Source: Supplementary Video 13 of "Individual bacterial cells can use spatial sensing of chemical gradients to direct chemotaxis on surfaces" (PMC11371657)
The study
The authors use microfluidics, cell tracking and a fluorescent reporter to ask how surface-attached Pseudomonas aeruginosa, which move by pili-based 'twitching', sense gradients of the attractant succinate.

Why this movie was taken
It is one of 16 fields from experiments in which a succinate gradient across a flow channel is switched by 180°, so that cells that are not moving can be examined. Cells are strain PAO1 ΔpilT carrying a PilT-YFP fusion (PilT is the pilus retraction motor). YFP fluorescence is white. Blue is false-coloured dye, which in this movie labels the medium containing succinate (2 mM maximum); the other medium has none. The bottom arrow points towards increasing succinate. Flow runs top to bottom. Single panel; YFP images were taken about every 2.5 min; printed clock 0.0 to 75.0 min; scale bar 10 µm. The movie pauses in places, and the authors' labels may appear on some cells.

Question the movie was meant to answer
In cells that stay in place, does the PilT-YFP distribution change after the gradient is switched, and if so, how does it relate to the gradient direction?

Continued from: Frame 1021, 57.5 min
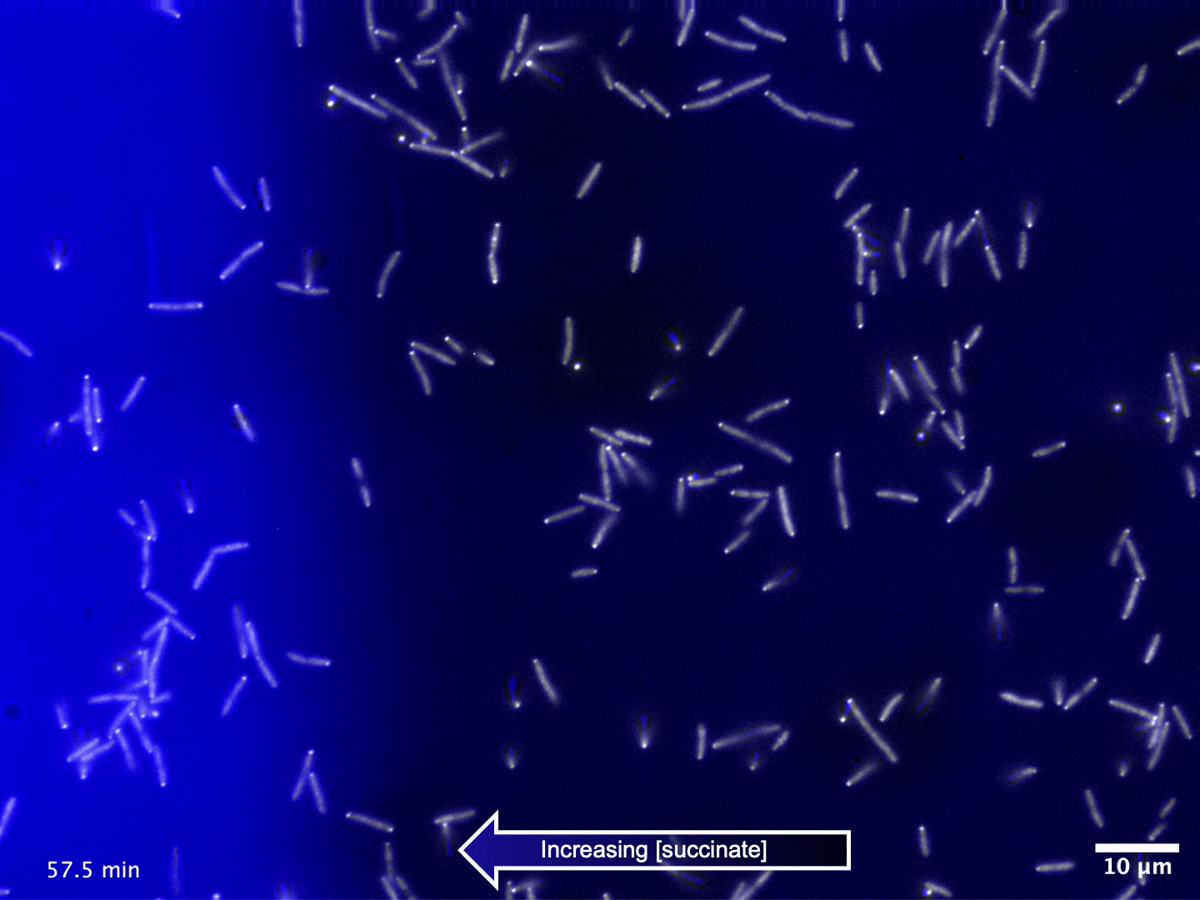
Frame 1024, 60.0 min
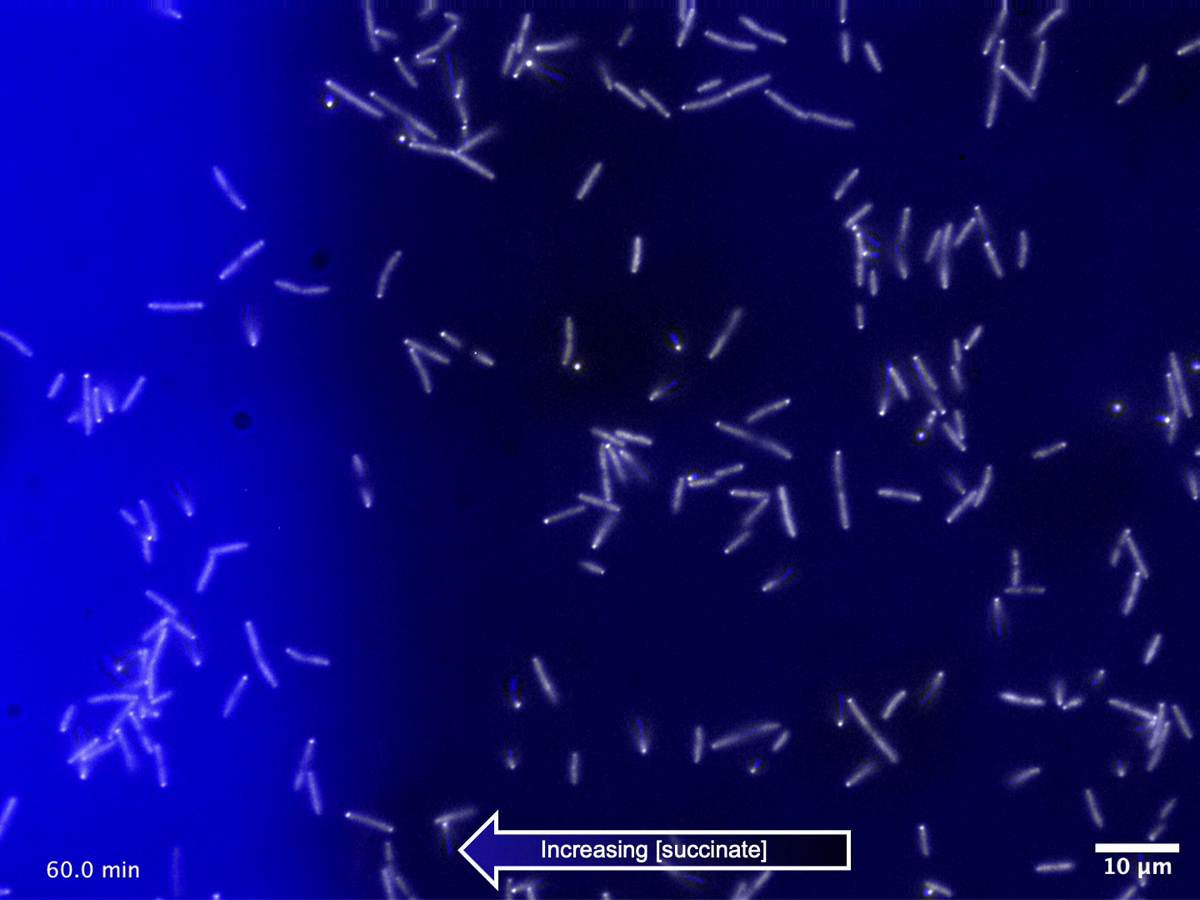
About 35 min after the reversal, most stationary cells still keep their PilT arrangement. On the rich side, a rod lying along the gradient retains similar foci at both poles. Nearer the transition, another roughly aligned rod keeps its brighter low-succinate pole. These polar pools probably maintain themselves for tens of minutes even if individual PilT molecules exchange, so a general re-sorting looks unlikely, and the shifts seen in a few marked cells stand out against this stability.

The cell overlapping its neighbour's middle has gone, and that neighbour now shows a bend but no strong mid-cell focus. This supports assigning the earlier spot to the overlapping cell's pole. A tilted cell now sits downstream and may be the same cell or a new arrival.

Detachment is the main change. On the rich side, an isolated rod and one of two side-by-side rods vanish, while near the low-succinate edge a rod with polar and mid-cell foci also disappears. The rod with a mid-cell gap stays put, not yet visibly separated into daughters.

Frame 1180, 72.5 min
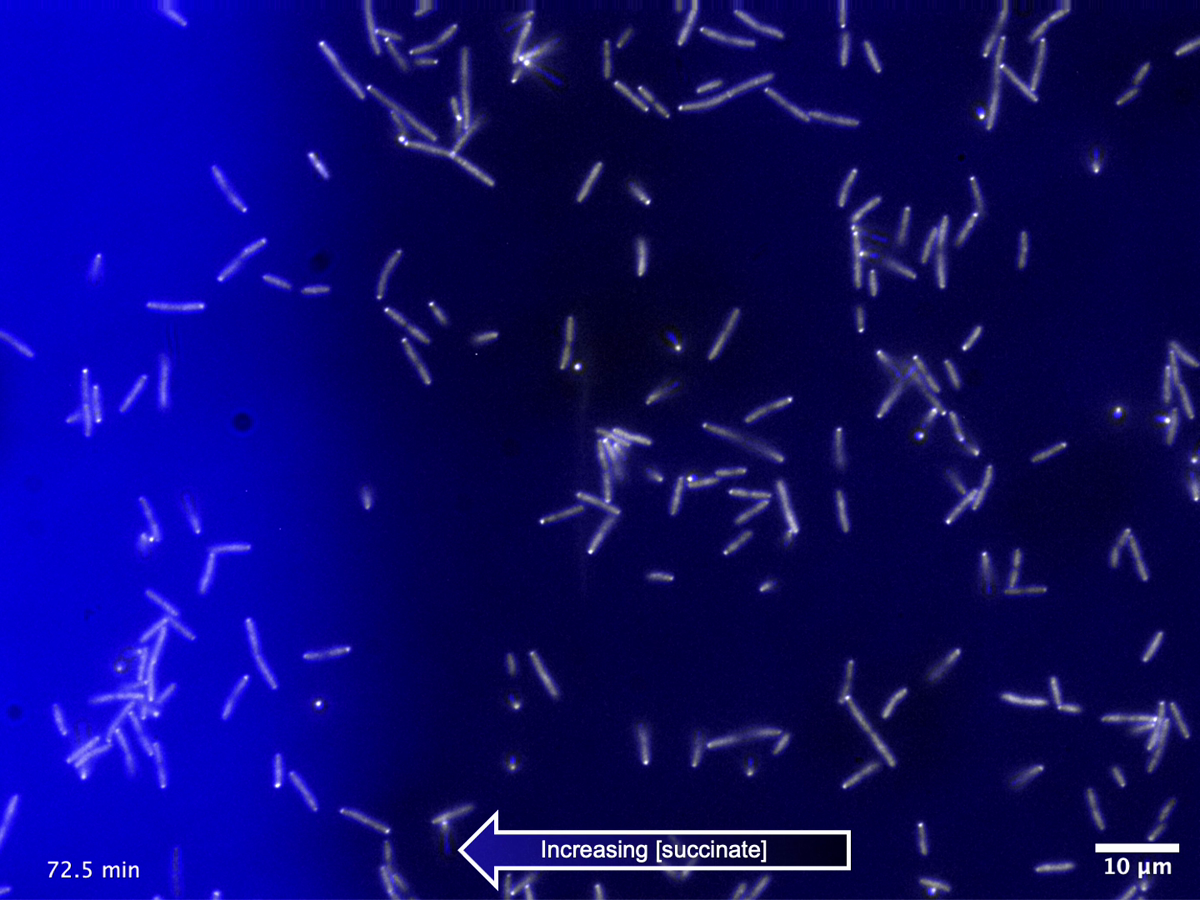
Slow crawling, division and turnover reshape the population about 47 min after the reversal, and the clearest crawlers go up-gradient. At the poor edge of the transition zone, the rod that had been creeping moves about 4 µm further upstream and toward higher succinate, and by 65 min its leading, up-gradient pole carries a clear PilT-YFP focus, free of the neighbour that obscured it. Marked cell 1 also moves on upstream with a bright leading pole while its body pivots. Flow opposes both, so pilus retraction is the likely motor, but the same paths run upstream, so flow-guided twitching cannot be separated from chemotaxis in these cells.

On the rich side, a stationary rod along the gradient keeps similar foci at both poles, so its PilT balance outlasts the new gradient.

The rod with the mid-cell gap loses one half by 65 min, leaving a short tilted cell. This supports a septum, with one daughter probably carried off. Within the transition zone, a bent rod becomes two short rods lying along the gradient, each with one pole probably newly made at the division site. On the poor side, a long rod lying along the flow separates into daughters.

The zone rod with the brighter low-succinate pole has shifted and pivoted by 72.5 min, unless it was replaced, so it is no longer a clean stationary test.

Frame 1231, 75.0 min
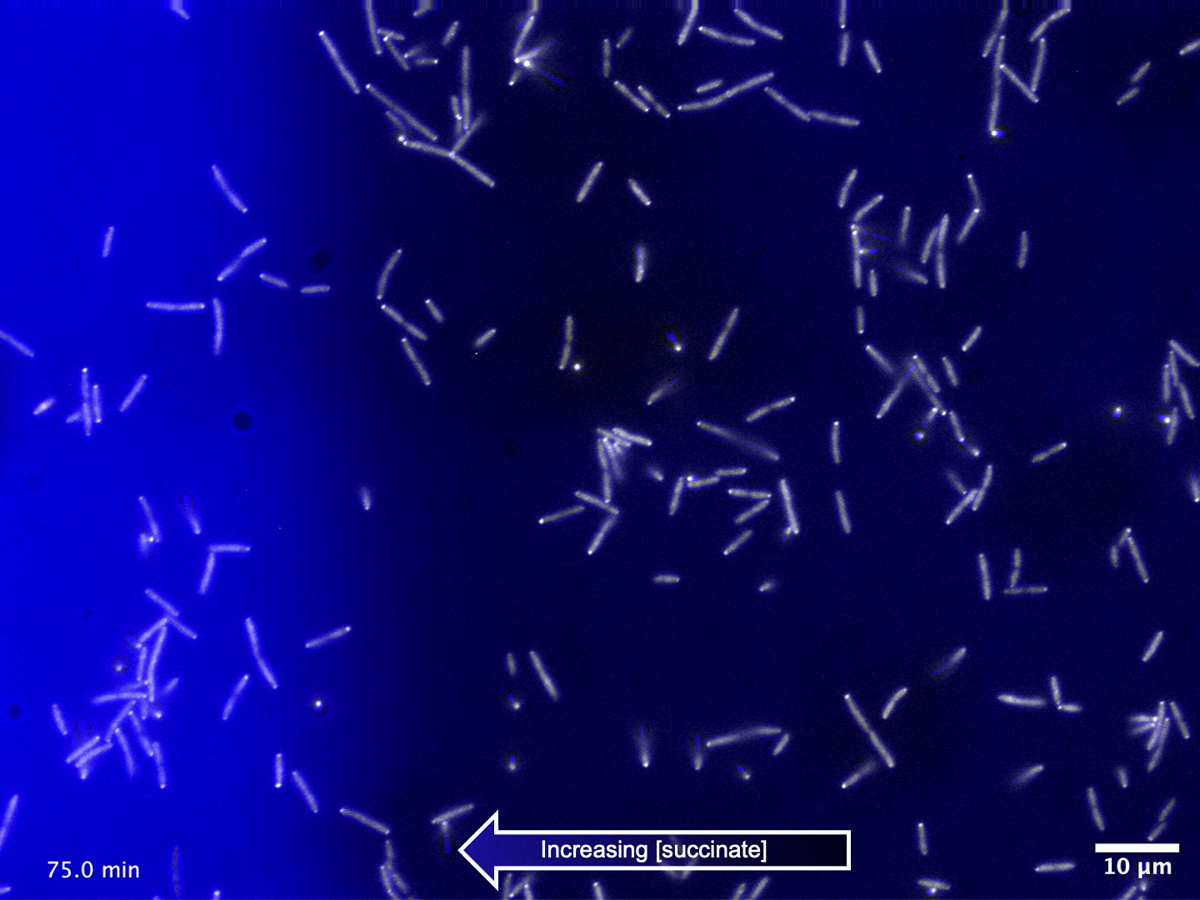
By the last imaging point, about 50 min after the reversal, PilT-YFP is still not re-sorted across the population, but several cells hold up-gradient foci. On the poor side, marked cell 7, which has stayed in place, keeps a clear focus at the pole facing higher succinate, no longer touched by any neighbour, beside one at its other end. Cells 1 and 2 also keep bright up-gradient poles. On the rich side, a rod lying along the gradient keeps foci at both poles. In the transition zone, a rod swings its low-succinate end about 2.5 µm upstream, yet that moving pole keeps its focus. Because it swings against the flow, pilus pulling is a plausible cause.

Tilt misleads once more: two half-lifted cells on the poor side now lie flat, each revealing a second polar focus. On the rich side, a partly lifted rod gives way to a flat, curved one upstream and down-gradient, either a large relocation or a replacement. A short bright rod near the transition leaves.

So PilT polarity can outlast a reversal in most cells while a minority repolarize. The cells that did so mostly shifted toward higher succinate, within about 10 min of the switch.

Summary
Attached *P. aeruginosa* rods gather PilT, the retraction motor, at poles where pili can pull, and PilT-YFP reports this as polar foci. From 0 to 22.5 min succinate kept its original direction. Most cells that stayed put kept their polar pattern, while others tilted, pivoted, divided, arrived or left, and one kinked rod crawled steadily upstream at about 1 µm per minute. Seven cells were marked at 22.5 min.

By 25.0 min the gradient had reversed. The two sides also received opposite steps in time: succinate arrived on one and was largely lost from the other. Most cells did not re-sort, but several repolarized within about 10 min. Cell 4 changed first, by 27.5 min; cells 1, 2, 3 and 7 followed by about 30 min and cell 5 by 35 min. Cell 1 then crawled toward its brightened pole, up-gradient and upstream. Division continued throughout, and many other apparent polarity changes were tilt.

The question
Yes, in a minority of cells, and mostly toward higher succinate. In cells 1 to 4 the pole facing the newly rich side brightened, and in cells 3 and 4 the opposite pole dimmed while they hardly moved. Cell 7 was brightest at its old up-gradient pole and then gained a lasting focus at the new one, though tilt had blurred that end before. Cell 5 brightened at its down-gradient pole. Cell 6 is mostly hidden by a neighbour. These outcomes match the authors' "correct" and "incorrect" marks where they can be read. An edge rod without a mark also switched its brighter pole up-gradient.

Because responders in place shifted according to gradient direction, this supports sensing along the cell's length; a step in time alone would not tell a cell which pole to choose. The limits are real: 22 flat rods followed from 15–22.5 to 32.5–42.5 min showed no average shift, the marked cells were chosen by the authors, and cells 4 and 7 lay where the dye profile was shallow.

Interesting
First, some rods carry a mid-cell PilT focus, and one with a mid-cell gap later lost a half (55.0 to 65 min). PilT may load onto future poles before daughters part. Moderately sure; test by imaging PilT-YFP with a septum marker such as FtsZ, following the new and old poles.

Second, PilT shift and movement agree: cell 1's leading pole brightened by 30 min, and it crawled about 4 µm that way by 40 min. In other work PilT gathers at the leading pole and relocates on reversal (PMC12632253). The fusion, these cells' only PilT, therefore probably supports retraction. However, *P. aeruginosa* also twitches upstream in flow without any gradient (PMC6787227), and these paths ran upstream too. Test by setting the gradient across several flow speeds, with labelled pili and a *pilA* deletion.

Third, many tilted rods, especially early on, keep their downstream pole sharp and their upstream end blurred, whereas upstream crawlers often show the reverse. Drag on a cell tethered at one pole should sweep its free end downstream, which suits the crawlers but not the others. Stiff polar adhesion or upstream pilus tension may explain these. Low confidence, because focal position matters; test with z-stacks, changed flow speed and pilus-less cells.

